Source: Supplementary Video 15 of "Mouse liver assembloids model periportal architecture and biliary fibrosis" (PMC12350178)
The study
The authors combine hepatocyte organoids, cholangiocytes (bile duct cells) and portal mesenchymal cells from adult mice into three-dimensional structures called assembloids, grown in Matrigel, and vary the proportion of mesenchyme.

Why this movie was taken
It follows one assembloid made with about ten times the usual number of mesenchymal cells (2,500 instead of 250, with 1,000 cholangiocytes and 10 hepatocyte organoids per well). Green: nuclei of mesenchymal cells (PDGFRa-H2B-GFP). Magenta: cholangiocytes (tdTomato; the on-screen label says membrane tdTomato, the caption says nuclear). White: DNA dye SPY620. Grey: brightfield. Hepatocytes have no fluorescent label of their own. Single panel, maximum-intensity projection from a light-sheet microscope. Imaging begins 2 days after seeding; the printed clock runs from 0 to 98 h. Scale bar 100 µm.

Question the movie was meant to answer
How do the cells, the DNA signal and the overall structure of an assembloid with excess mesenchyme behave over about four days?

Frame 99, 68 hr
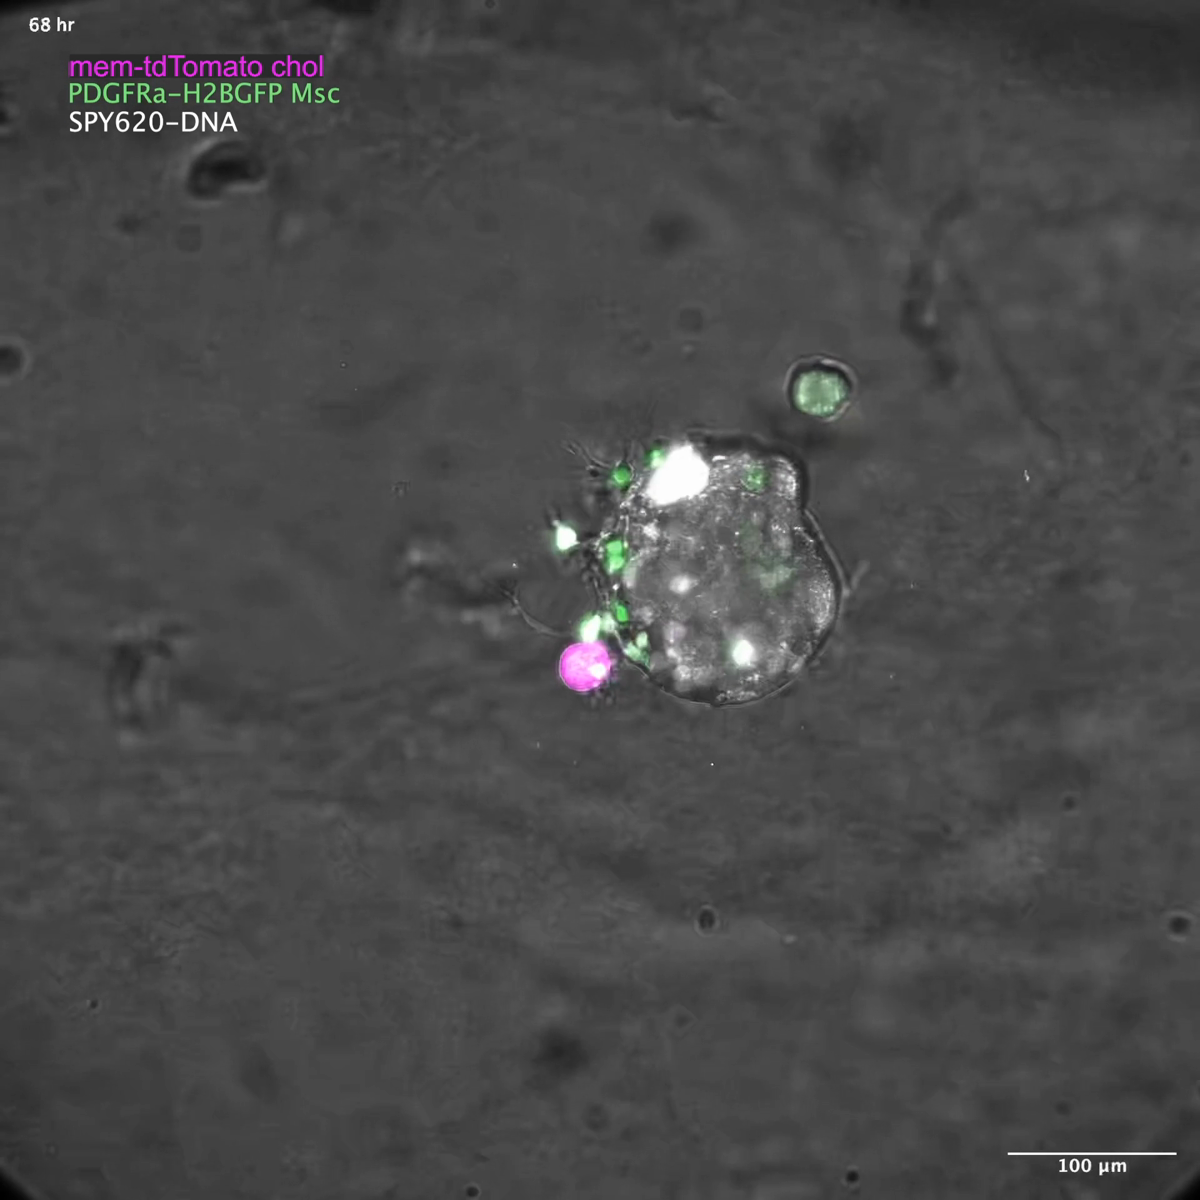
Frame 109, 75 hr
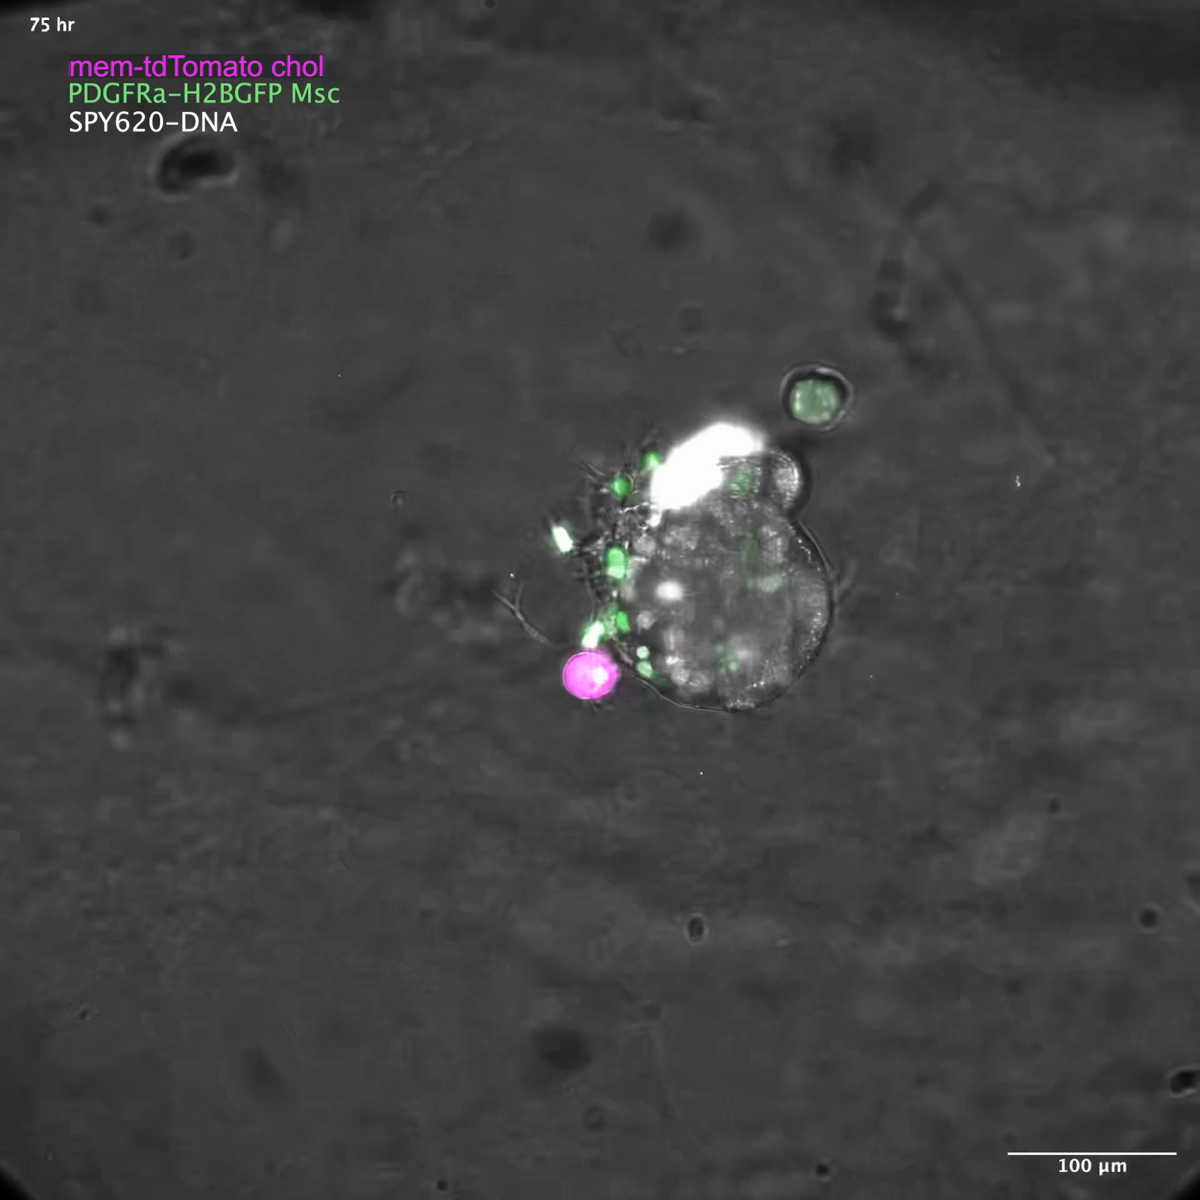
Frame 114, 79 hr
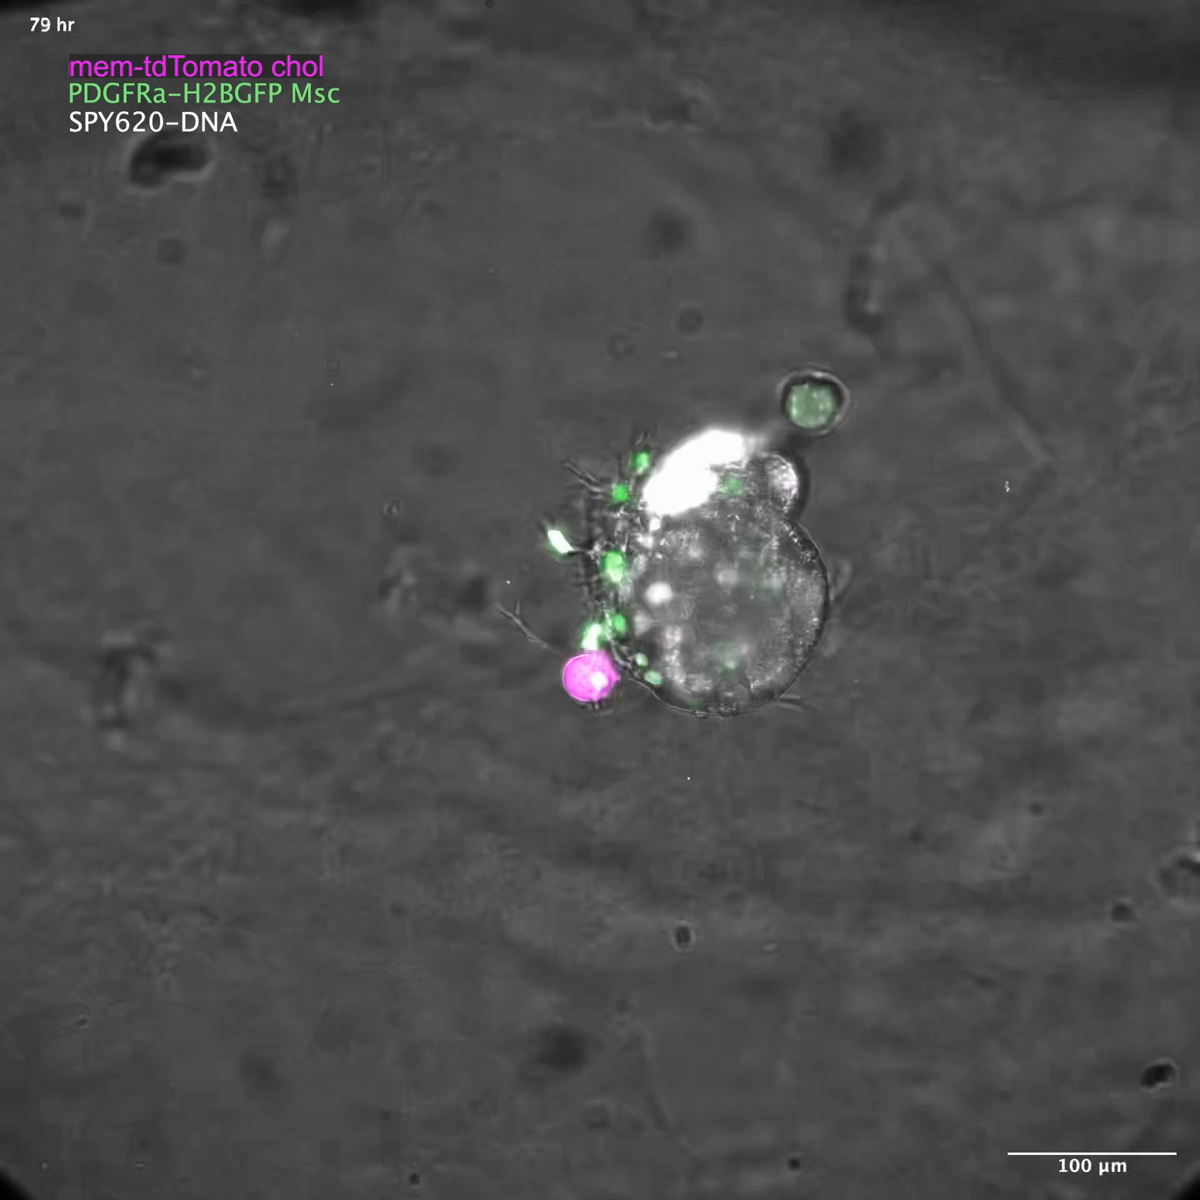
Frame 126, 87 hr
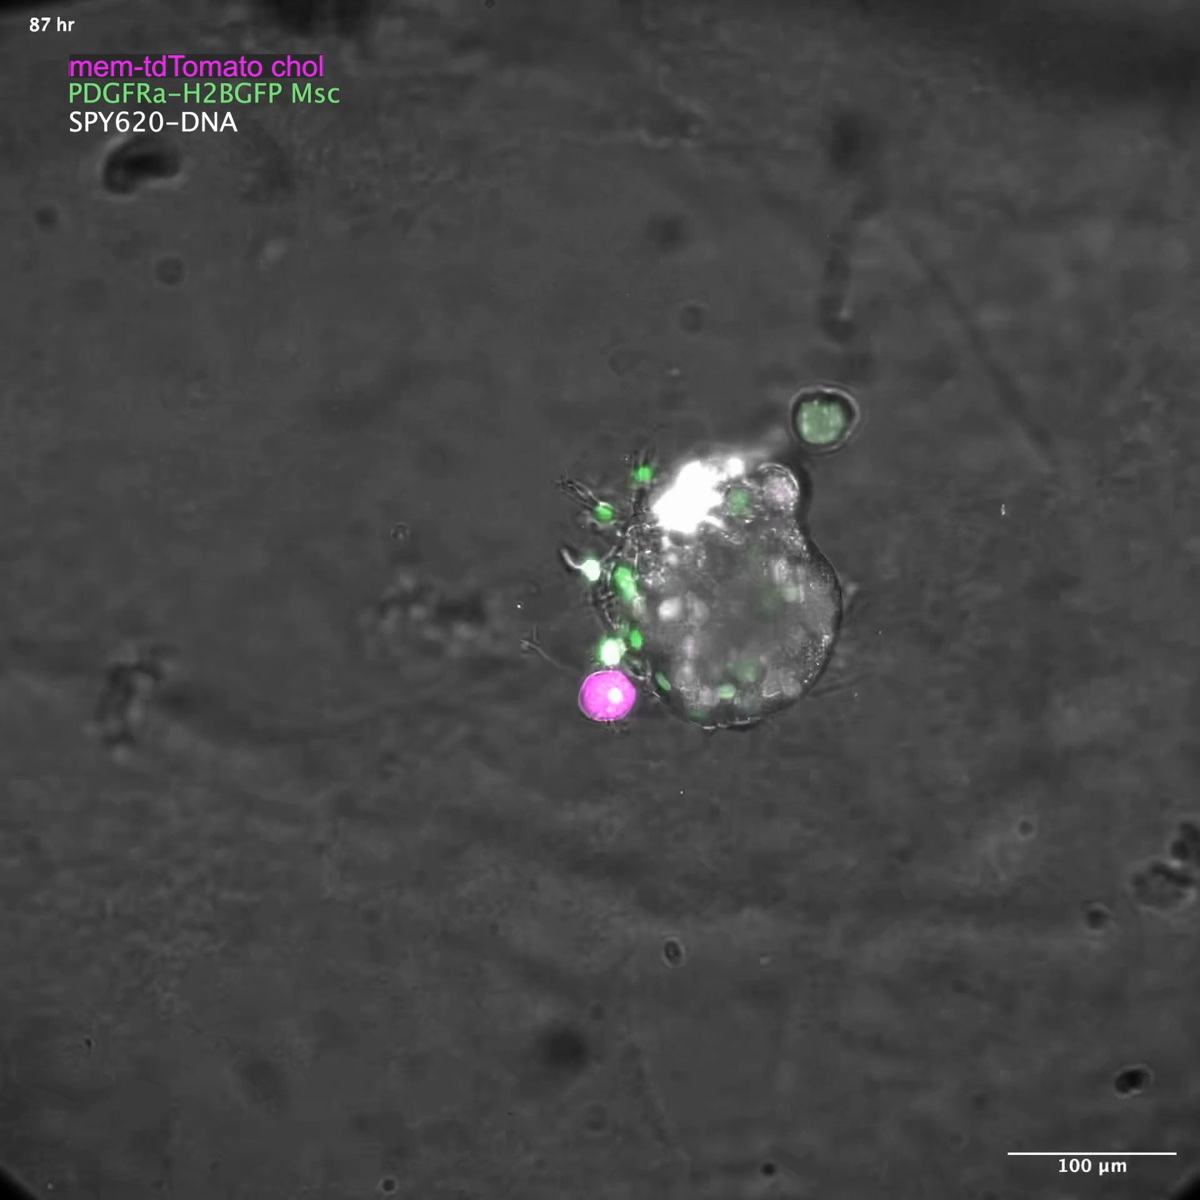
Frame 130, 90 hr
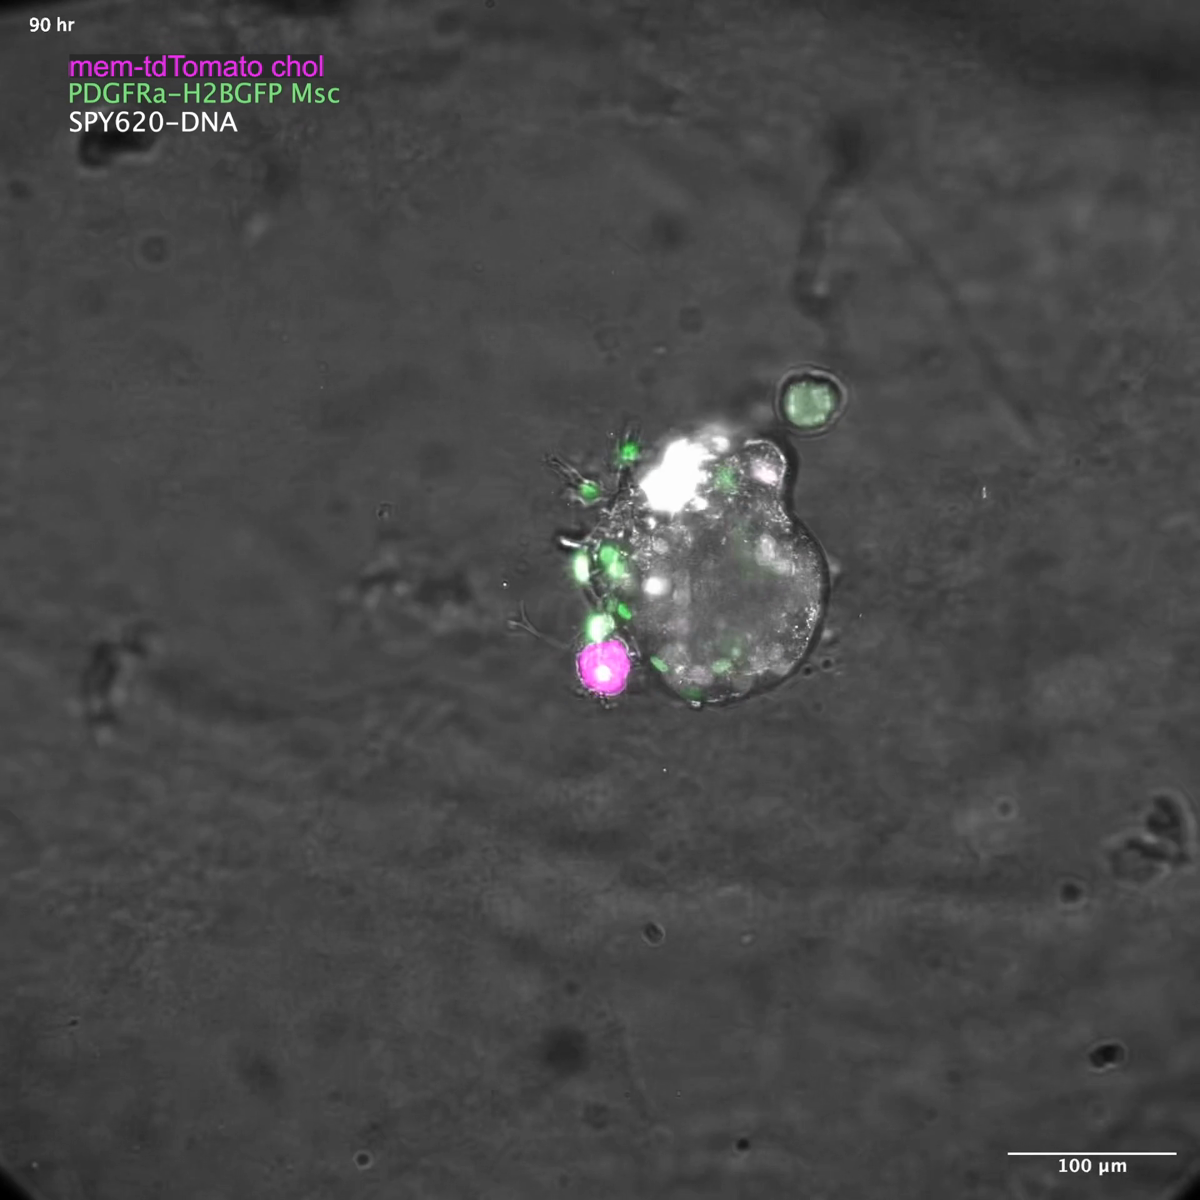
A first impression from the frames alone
A saturated DNA mass appears in about an hour, spreads along the rim for several hours, then stops and breaks up while the rest of the organoid persists. Seen in frames: pale SPY620-DNA signal at 66 h becomes a saturated mass by 67 h. It extends along the outer rim until about 74-75 h, holds to 79 h, then shrinks to a ragged clump by 94-98 h. Growth is directional along the edge, and most of the organoid keeps its outline. Inference: a self-limited burst of neighbour-to-neighbour rupture, or released chromatin held on the surface by mesenchyme and matrix. A spread that stops in otherwise intact epithelium needs explaining, because something must have contained it. Dye aggregation and mesenchymal rather than hepatocyte death remain open.

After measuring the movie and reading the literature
DNA burst fills a pocket, then extends outward
In one liver tissue model with too many connective-tissue cells, a bright mass of DNA dye filled a surface pocket, extended to one side for several hours and shrank again; the authors already report and count such bursts, and whether the later part lay outside the cells is likely but not proved.

Said first: this is one event in one assembloid, and the tests that would decide its nature (unprojected stacks, membrane label, impermeant death dye, DNase) cannot be run on this movie. No second fibrotic movie with a readable DNA channel was available.

What is seen is clear. A dark pocket lies at the upper surface of the hepatocyte organoid, bordered by mesenchymal cells, for hours beforehand. At 66.5 h a pale DNA-dye signal appears in it and about an hour later the site is saturated. By 70 h the mass covers the pocket, 1,028 µm². It then lengthens one way, with a fixed left edge, to about 1,740 µm² at 74-75 h, holds to about 81 h and falls to 795 µm² by 98 h. The last part to fill, a tongue, is the first to clear: 38% filled at 83 h while the pocket is still 95% filled.

Where the tongue lies is less certain. Its grey level before the burst was close to background, and it overlies the dark edge band, which suggests material outside the cells. Against this, local texture there was nearly that of the organoid, registration is approximate after about 87 h, and a bulge of the organoid later moves into the same zone. Released DNA spilling from a pocket remains the best account, at 0.6; rupture passing from cell to cell is less likely but not excluded. A limited release would stop without a barrier, which is inference.

The source cell is also open. The authors name hepatocytes. Here a GFP-positive nucleus and briefly a second green object lie in the burst and are not separately seen later, though saturation could hide them.

In 0 of 2 usual-ratio movies does a mass spread outside the organoid, by eye in sampled frames. However, Video 6 has a single-step jump in saturated area as large as this one, and one compact bright object, so suddenness and size alone are not specific.

The finding is already published. The paper reports big bursts of DNA signal and cites this video. Its review file shows stills matching this assembloid and plots bursts per organoid, more in the fibrotic-like condition but present in both. It also reports that caspase inhibition did not reduce death. The nearest outside result opened is extracellular DNA deposition from necrotic hepatocytes in injured mouse liver (PMC6115735). Left as new is only the order of filling, extension and shrinkage in this single burst. Fig. 5 and Extended Data Figs 10, 12 and 13 were not opened.

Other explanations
(1) Neighbour-to-neighbour rupture. For: stepwise growth over 7 h, 75 µm length, texture in the tongue zone. Against: tongue mainly over the dark edge band and background, with textured epithelium still beside it afterwards. About 0.15.
(2) Mesenchymal cell as source or co-source. For: a GFP nucleus at registered (691-700, 465) and a second GFP object at (670, 478) in frame 96 lie in the burst; neither is separately seen afterwards, whereas the nucleus at x 747 is still found at x 714 in frame 141. Against: saturation hides GFP and the nucleus may lie under the core. About 0.25; overlaps with the best explanation.
(3) Precipitate or drifting debris. Against: arises in place with a pale stage; no incoming object seen. About 0.05.
(4) Glow from a brightening point. Against: fixed left edge, one-sided tongue. About 0.05 as whole cause.
(5) Dye filling a leaky lumen or space, not DNA. For: filling of a pocket. Against: only general knowledge that the dye brightens on DNA; not tested here. About 0.1.

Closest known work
PMC12350178 (source; opened): nearest. Same event shown and bursts counted. Left as new: only the order fill, extend, shrink in one burst.
PMC6115735 (opened in passages): large extracellular DNA deposits from necrotic hepatocytes in acetaminophen-injured mouse liver. Differs: toxin, in vivo, no single-burst kinetics.
PMC7387414 (opened in passages): sudden discharge of enlarged chromatin from leukocytes and HEK293T cells in serum-free medium. Differs: cells and trigger.
PMC11947162 (opened in passages): ferroptosis spreading through contacting membranes; bears on rival 1.
PMC11639682 (not opened; abstract): ferroptotic waves at about 5.5 µm/min; the right edge here moves about 30 µm in about 7 h.

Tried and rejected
Neighbour-to-neighbour spread as the main account: less likely, not excluded.
Drift as cause of the one-sided growth: growth survives registration. A first registration attempt failed on a software error.
Repeated frames: present, do not create the event.
Size of the jump as a specific mark: rejected. Video 6 has a slightly larger single-step jump (1,483 px against 1,363 px) and a GFP-overlapping clump of 4,880 px against 4,730 px here; scale and display differ between movies.
Earlier white patch at the left rim, 18-30 h (527 px in frame 31): real, mixed with GFP, not shown to be the same process.
Fate of the GFP nucleus in the burst: undecidable under saturation.

